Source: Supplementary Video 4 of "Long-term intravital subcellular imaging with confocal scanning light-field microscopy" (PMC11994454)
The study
The authors build a 3D fluorescence microscope, csLFM, which adds line-confocal illumination to scanning light-field microscopy (sLFM), and test it in living animals against sLFM and confocal light-field microscopy without scanning (cLFM).

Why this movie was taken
It is the liver imaging test, done under low excitation light. The exposed liver of an anaesthetised wild-type mouse (C57BL6/J, male, 7–8 weeks) is filmed with a ×63/1.4-NA oil objective. Neutrophils are labelled with Ly6G antibody and vessels with wheat germ agglutinin (WGA), both injected intravenously. In the last frame yellow appears to be the neutrophil label and magenta the vessel label (inferred, not stated). The movie has parts with title cards; Part I compares sLFM, cLFM and csLFM. The last frame shows 3D boxes, csLFM above and cLFM below, with printed labels, arrowheads, a 20 µm scale bar, playing speed ×150 and clock 00:20:00 (read as 20 min). The cLFM images come from the same raw data as csLFM. Frame interval not given; the clock may restart between parts.

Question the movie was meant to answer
What do neutrophils and their fine structures do in and around liver vessels over time, and how does each imaging method show them?

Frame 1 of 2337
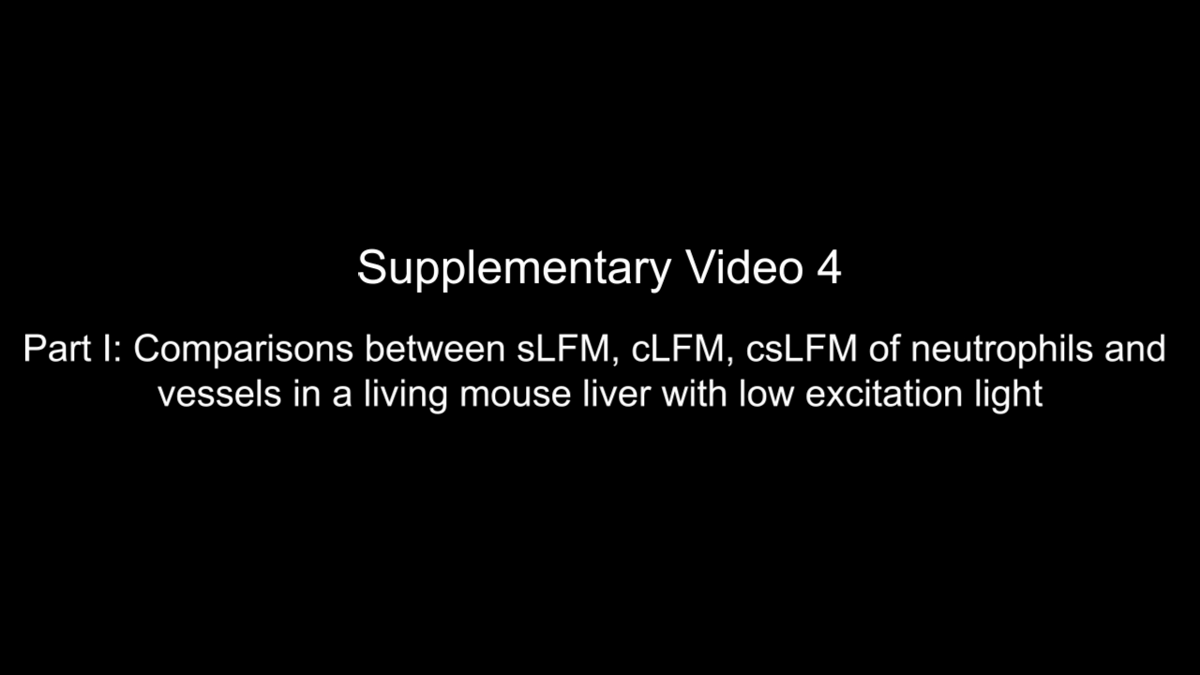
The liver filters portal and arterial blood through sinusoids, capillaries only slightly wider than a leukocyte, lined by fenestrated endothelium and patrolled by resident Kupffer cells. Neutrophils pass through these channels constantly. In other intravital studies, some squeeze by with the flow while others adhere to the sinusoid wall and crawl, especially when injury or infection activates them; a crawling neutrophil pushes out an actin-rich front, pulls in its rear and can leave thin membrane tethers behind. Here, antibody against Ly6G, a surface protein of mouse neutrophils, marks those cells and their membrane extensions, while WGA binds sialic acid and N-acetylglucosamine on the endothelial glycocalyx and so outlines the vessels. Together they should show whether a neutrophil is flowing, stuck or crawling, and what its fine processes do against the wall. Surgical exposure of the liver, and antibody binding itself, could mildly activate neutrophils, so their behaviour may not be fully resting. Low excitation light is meant to limit phototoxic injury that could itself recruit them.

No cell or vessel is visible yet: this frame is only the title card announcing the sLFM, cLFM and csLFM comparison, so the starting state of the neutrophils and of the circulation remains unknown.

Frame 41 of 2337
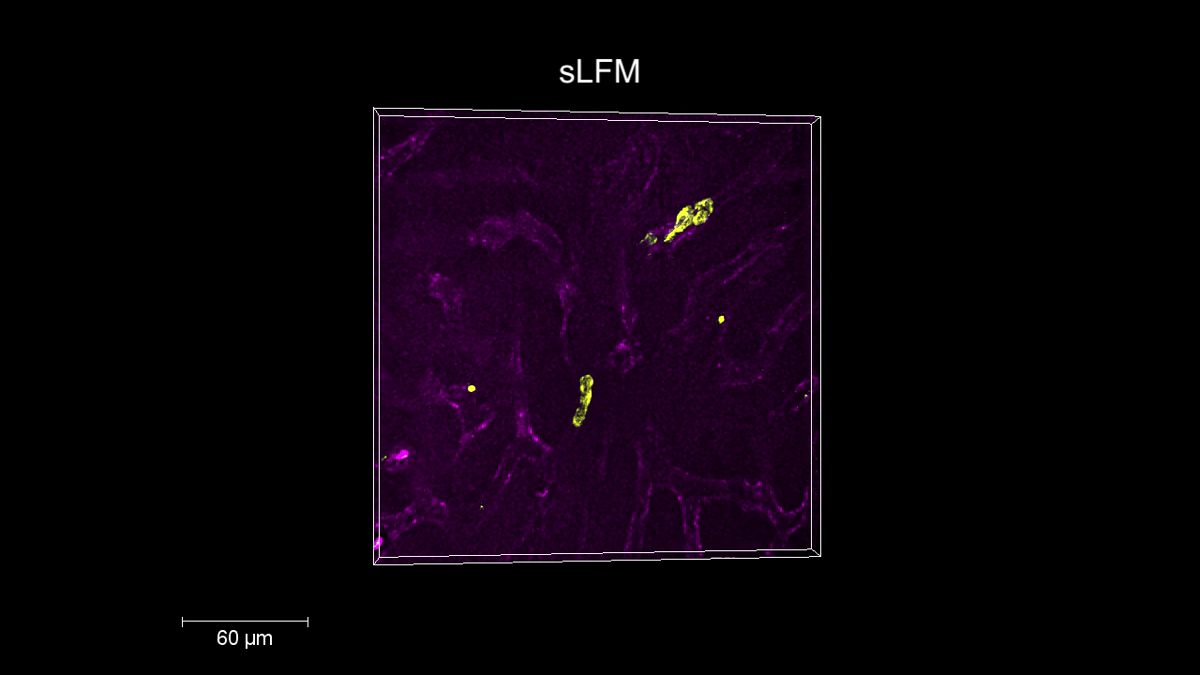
Two or three neutrophils sit within the liver's sinusoidal network, stretched into elongated shapes rather than rounded. The central one is about 25 µm long and 6 µm wide, which fits a cell confined in, or crawling along, a capillary about as wide as itself: the clearest WGA-lined sinusoids, paired walls that branch and rejoin, are roughly 7 µm across. The larger Ly6G-positive body, about 30 µm long, lies along a WGA-stained wall and narrows at one end, with a separate labelled piece just beyond. It may be two touching cells, or one cell with a thin rear whose link to that piece is too faint to show.

Ly6G signal concentrates at the cell margins, as expected for a surface antibody. The compact spots of about 3 µm are too small for whole neutrophils; they could be shed membrane or antibody aggregates. WGA staining is patchy, and sLFM background may hide weak walls. A single view cannot distinguish crawling from arrest.

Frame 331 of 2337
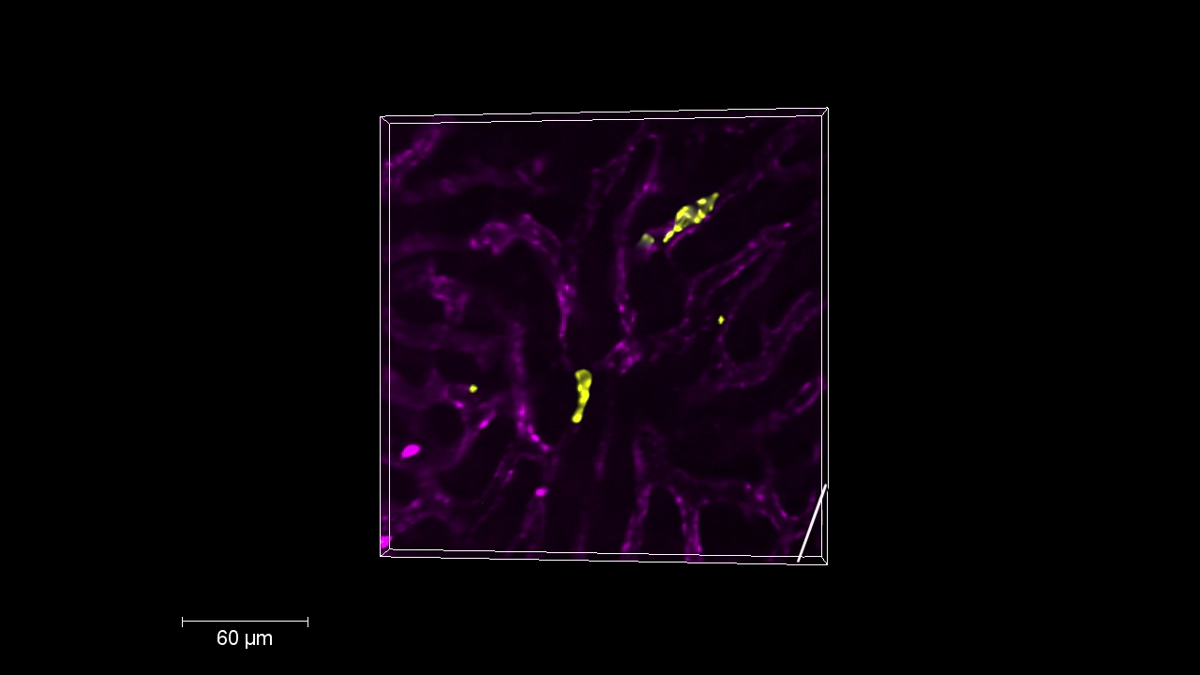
The neutrophils have probably crept a few micrometres between two recordings, although no clock gives a rate. The same field is shown by sLFM, then csLFM, now almost entirely cLFM. From sLFM to csLFM the central cell lies about 3 µm farther on at its broad end and about 1.5 µm at the other, and the tip of the larger body about 3 µm farther along its vessel, while the small Ly6G-positive spots stay within about 1 µm. From csLFM to cLFM, which share raw data, neither cell shifts. A change of method alone should not move cells and leave spots in place, so the sLFM view was probably recorded at another moment. The steady spots are then attached to the wall or lie in tissue.

With background removed by csLFM, WGA traced longer, branching sinusoid walls separated by dark gaps, probably plates of unlabelled hepatocytes. The earlier patchiness therefore came partly from walls lost in sLFM background, although beaded WGA staining remains and may reflect uneven glycocalyx. cLFM blurs that beading.

The central neutrophil now tapers from a broader end, and the larger body has a more pointed far end, reshaping that fits slow crawling. The gap to the separate Ly6G-positive piece persists even in csLFM, weakening, though not excluding, a thin connecting rear.

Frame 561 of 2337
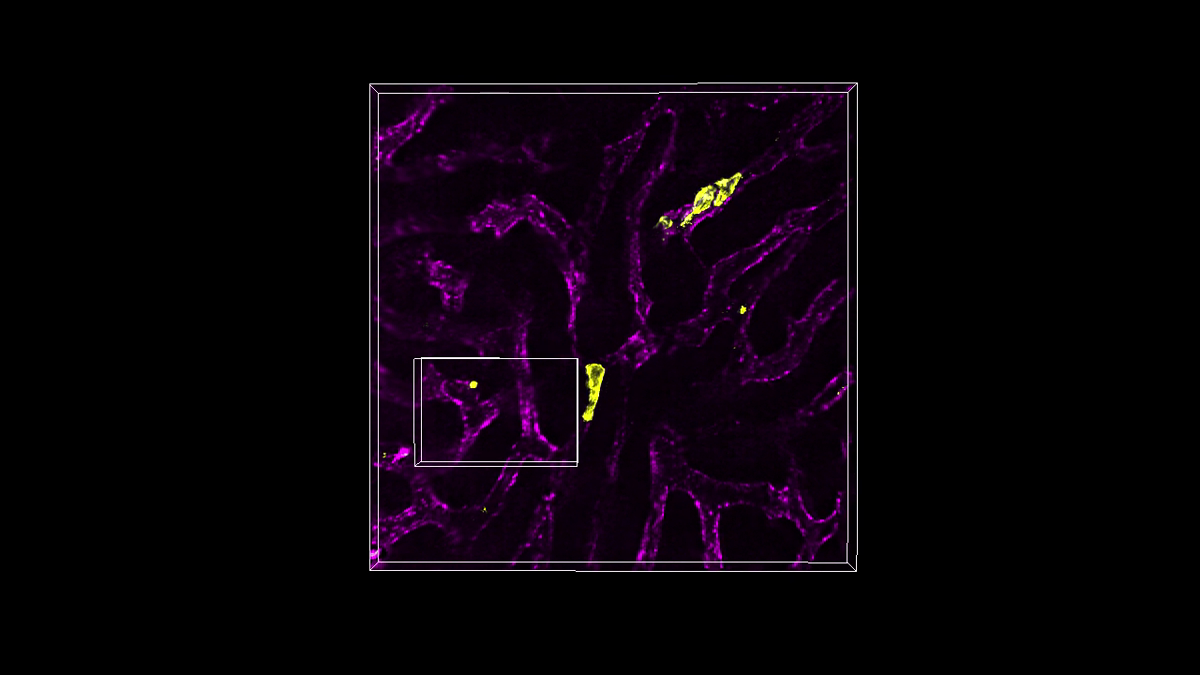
The neutrophils and sinusoids do not visibly change: each cell keeps its place and outline as the display returns from cLFM to csLFM and then enlarges slightly. With no clock running, this still says nothing about arrest.

What becomes clearer is the cell surface. In csLFM, Ly6G on the larger body forms a mesh of ridges around dimmer patches, probably a folded plasma membrane, or two cells pressed together. The central neutrophil has a broad end about 8 µm across, tapering to roughly half that. In other crawling neutrophils such polarity means a wide front and narrow uropod, but direction cannot be inferred here. WGA runs beside both the larger body and its separate piece, suggesting they share one sinusoid; a thin unlabelled link remains possible.

The rounded WGA blobs in cLFM shrink or disappear in csLFM, so they should not be taken for WGA-positive cells. A boxed region now singles out one small Ly6G spot beside a sinusoid branch; it is still too small to be a whole neutrophil.

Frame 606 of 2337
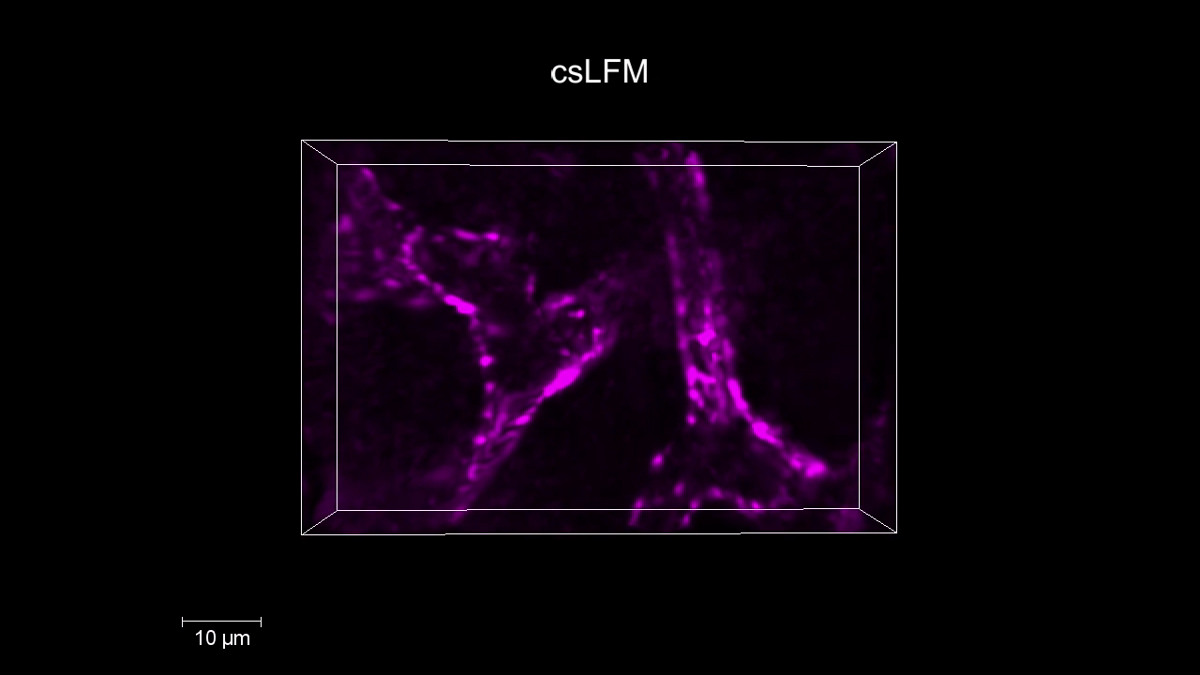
The sinusoids do not visibly remodel: the display enlarges the boxed region and then shows its WGA-stained vessels without the neutrophils. The Ly6G spot of about 3 µm stays beside the end of a short stretch of wall until the switch, then vanishes while the walls keep their pattern. That fits the Ly6G channel being hidden, so it is not evidence that the spot detached or was cleared.

Up close, WGA outlines a straight sinusoid about 5–7 µm across that widens into a fork, and a neighbouring vessel that branches. A neutrophil would have to deform to fit the narrower stretch. The walls carry beads of roughly 1 µm and brighter streaks. These are probably uneven glycocalyx, or WGA taken up by the endothelium, which in other studies is strongly endocytic; bound platelets or Kupffer-cell membrane could contribute. Individual fenestrae, typically 0.1–0.2 µm wide, are too small to explain the gaps. The unlabelled spaces, about 15–20 µm across, fit hepatocyte plates.

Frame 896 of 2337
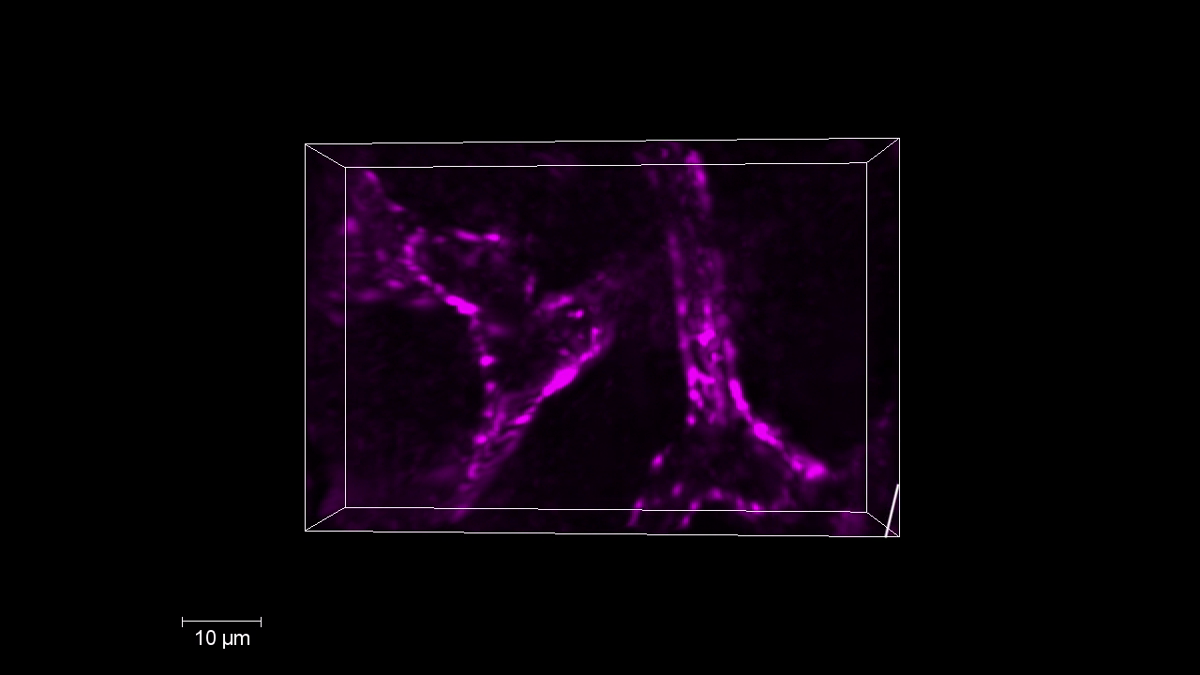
The sinusoids show no remodelling: their walls, forks and WGA beads return in the same pattern after the volume is rocked and shown by sLFM, then again by csLFM. With no clock running, this probably replays one moment and cannot show how stable the endothelium is.

The comparison does test what the WGA pattern means. The brightest streak on the branching vessel and the beads along the outer wall of the fork appear with both methods, so they are probably real concentrations of WGA-binding sugars, on the glycocalyx or inside endothelial cells. The fine mesh between the straight sinusoid's two walls is clear only in csLFM. It probably belongs to endothelium on the tube's near or far side, seen face-on, although WGA bound to blood cells inside could also contribute. The diffuse signal across the hepatocyte spaces in sLFM vanishes in csLFM, so it is background and not evidence of WGA leaking out of the vessels.

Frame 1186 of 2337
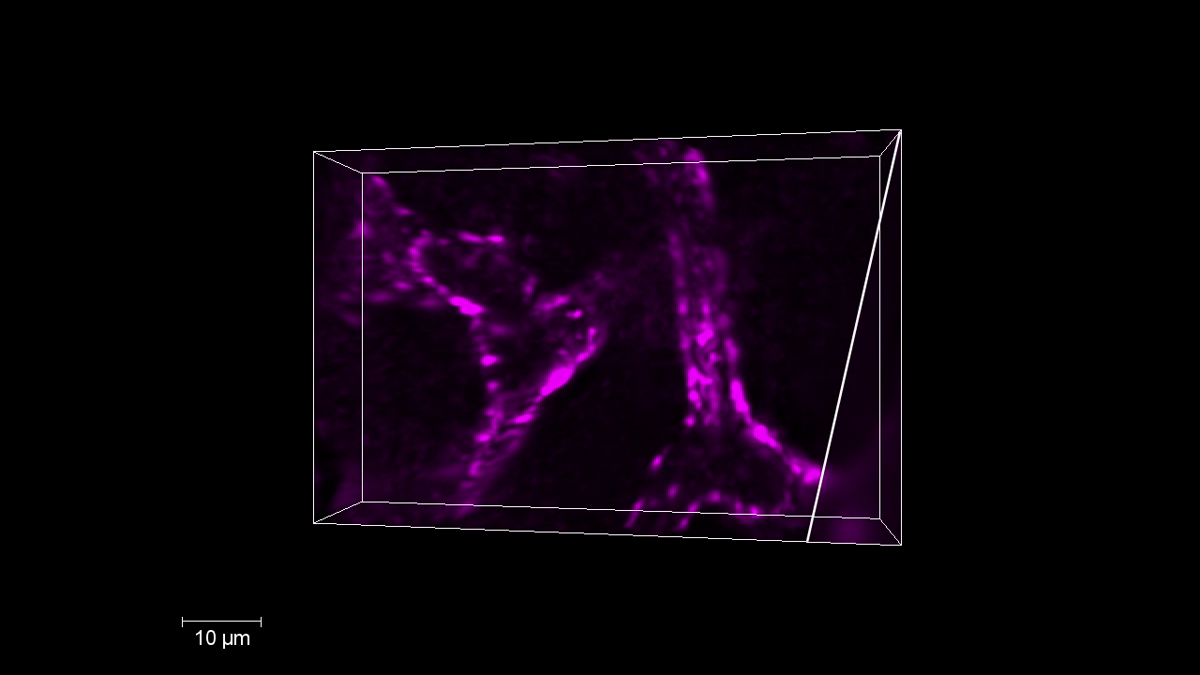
The sinusoids do not visibly change: after cLFM replaces csLFM, the same WGA beads, walls and fork return. Because both views come from the same raw data, nothing lost in between reflects loss of endothelium or glycocalyx.

Tilting the volume adds evidence about the straight sinusoid. Its brightest central WGA patch shifts relative to the two side walls, nearer the outer one, so it probably lies at a different depth. This modestly favours endothelium on the tube's near or far face, although WGA-coated material against that face remains possible.

In cLFM this mesh merges into a few blobs, the fork's outer wall becomes a chain of swellings that could pass for attached platelets or cells, and the fork's far wall nearly fades, making an open branch look incomplete. The csLFM view shows smaller beads and streaks with the branch continuing, a route a neutrophil could follow, though none is shown here.

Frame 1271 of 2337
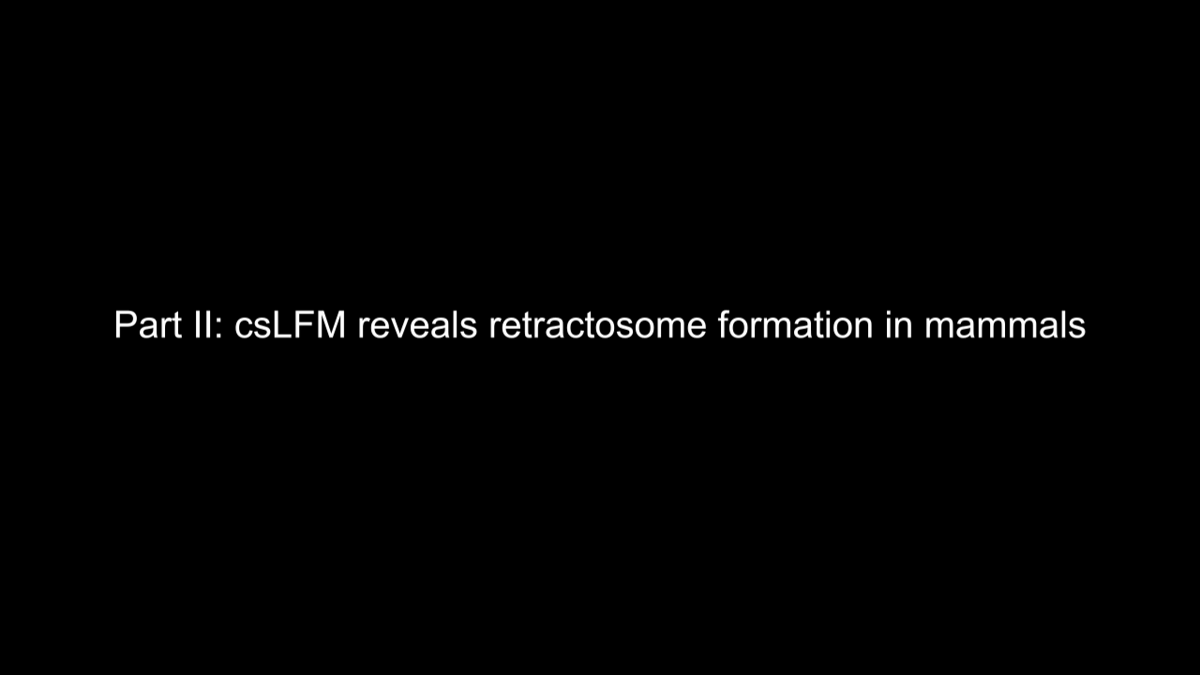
The sinusoid walls do not remodel: tilting the csLFM volume brings the central WGA mesh against the straight vessel's outer wall, and tilting back separates them again. That reversible shift supports a depth difference, most simply endothelium on the tube's near or far face.

The subject now turns to neutrophils shedding membrane, though the title card shows no cell yet. In cultured cells, a migrating cell's rear stays anchored and draws out thin retraction fibres; when these break, their remnants become retractosomes, vesicles of roughly 50–250 nm. They differ from migrasomes, usually 0.5–3 µm, which swell on fibres that are still attached. The earlier Ly6G spots of about 3 µm therefore look too large for single retractosomes, even allowing for blur, but could be migrasomes, membrane fragments or antibody aggregates.

The convincing sequence would be a crawling neutrophil drawing out a Ly6G-positive fibre that breaks into small pieces left along its path; isolated spots alone would not show their origin.

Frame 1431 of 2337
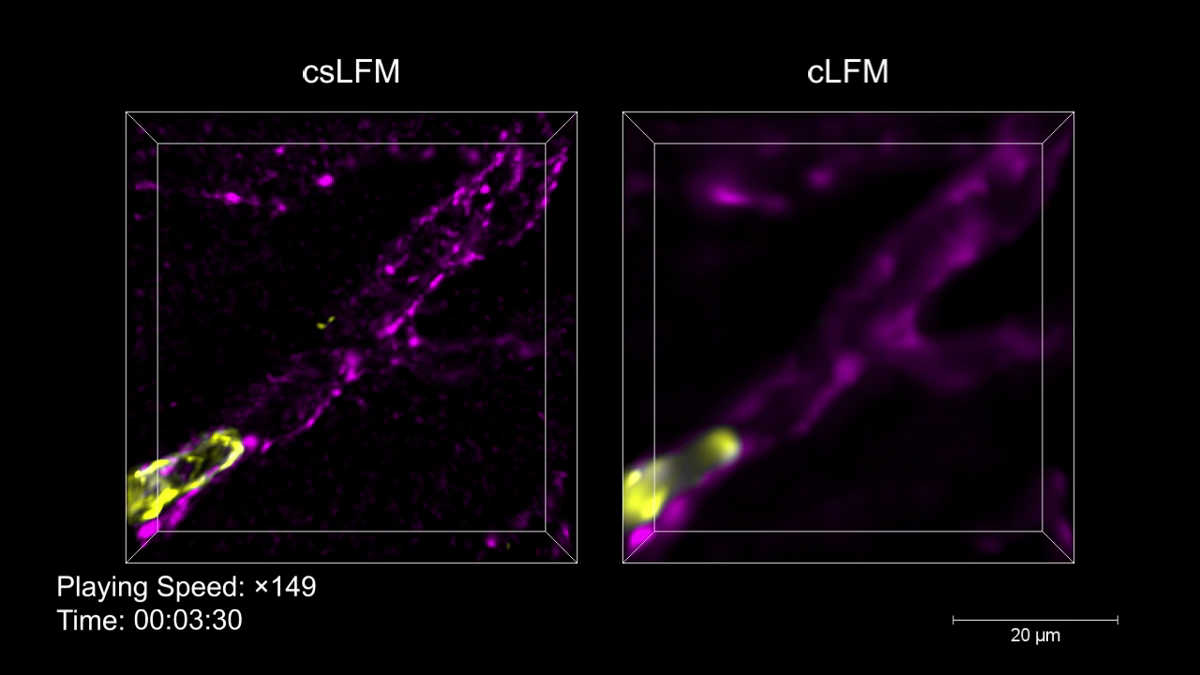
The neutrophils from the first field have moved: the same sinusoids return, and the larger cell has pushed a blunt process about 6–7 µm farther along its vessel than in the earlier csLFM view, assuming that view came first. The central neutrophil has also changed, its broad end reaching about 4 µm farther and splitting into two short lobes, while its narrow end follows by about 2 µm. The small Ly6G spots stay put, so the cells crawled and the tissue did not simply shift. The enlarged box holds only the leading part of the larger cell; its round body, and an irregular tail ending near the separate Ly6G-positive piece, lie outside. The blunt process fills most of the channel's width, as a protruding front under confinement would. csLFM shows Ly6G as a rim around a dim interior, as expected for a surface antibody, whereas cLFM fills the cell in.

About 17 µm ahead of the blunt front, two Ly6G specks, each roughly 1 µm or less, sit beside the faint WGA wall; cLFM loses them. They are closer to retractosome size than the earlier 3 µm spots, though blur hides their true size. Lying ahead of the advance, they more likely came from an earlier cell, or are antibody aggregates. The clock now reads 3:30, and cell and specks hold still in the last views, so shedding has not been seen.

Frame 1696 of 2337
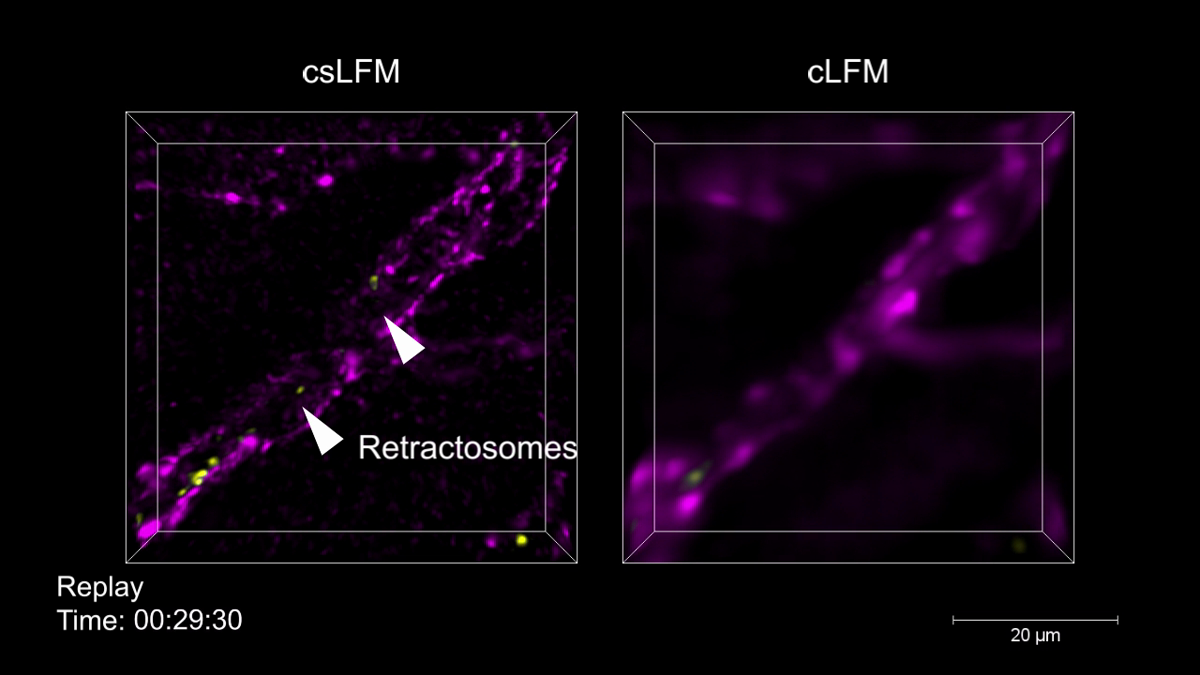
A neutrophil crawled along this sinusoid, drew out a long tail and left Ly6G-positive fragments behind; the replay repeats this one passage. Its blunt end led, so the specks ahead of it at 3:30 cannot be this cell's trail.

The front advanced about 3 µm/min in projection, far too slow for free flow and consistent with adhesion-dependent crawling. At 11:30 a continuous tail at least 25 µm long joined the body; by 12:00 a gap of about 3 µm separated them, so the link had broken or become too thin to detect. Up to about 2 µm wide, the labelled retraction fibre is probably a bundle or stretched rear. Actomyosin contraction probably pulled against lingering adhesions.

By 20:30 separate pieces replaced the tail, and some remain at 29:30, after the cell has left. This supports the retractosome label; elsewhere retractosomes form along fibres within minutes, whereas migrasomes need hours (PMC11473597). One speck's shifted position leaves its identity uncertain, and cLFM misses the faint specks. The cell did not simply run on: at 22:30–23:00, while its rear was still at the far end of this vessel, a Ly6G-positive process already extended along a neighbouring channel, so it probably turned there.

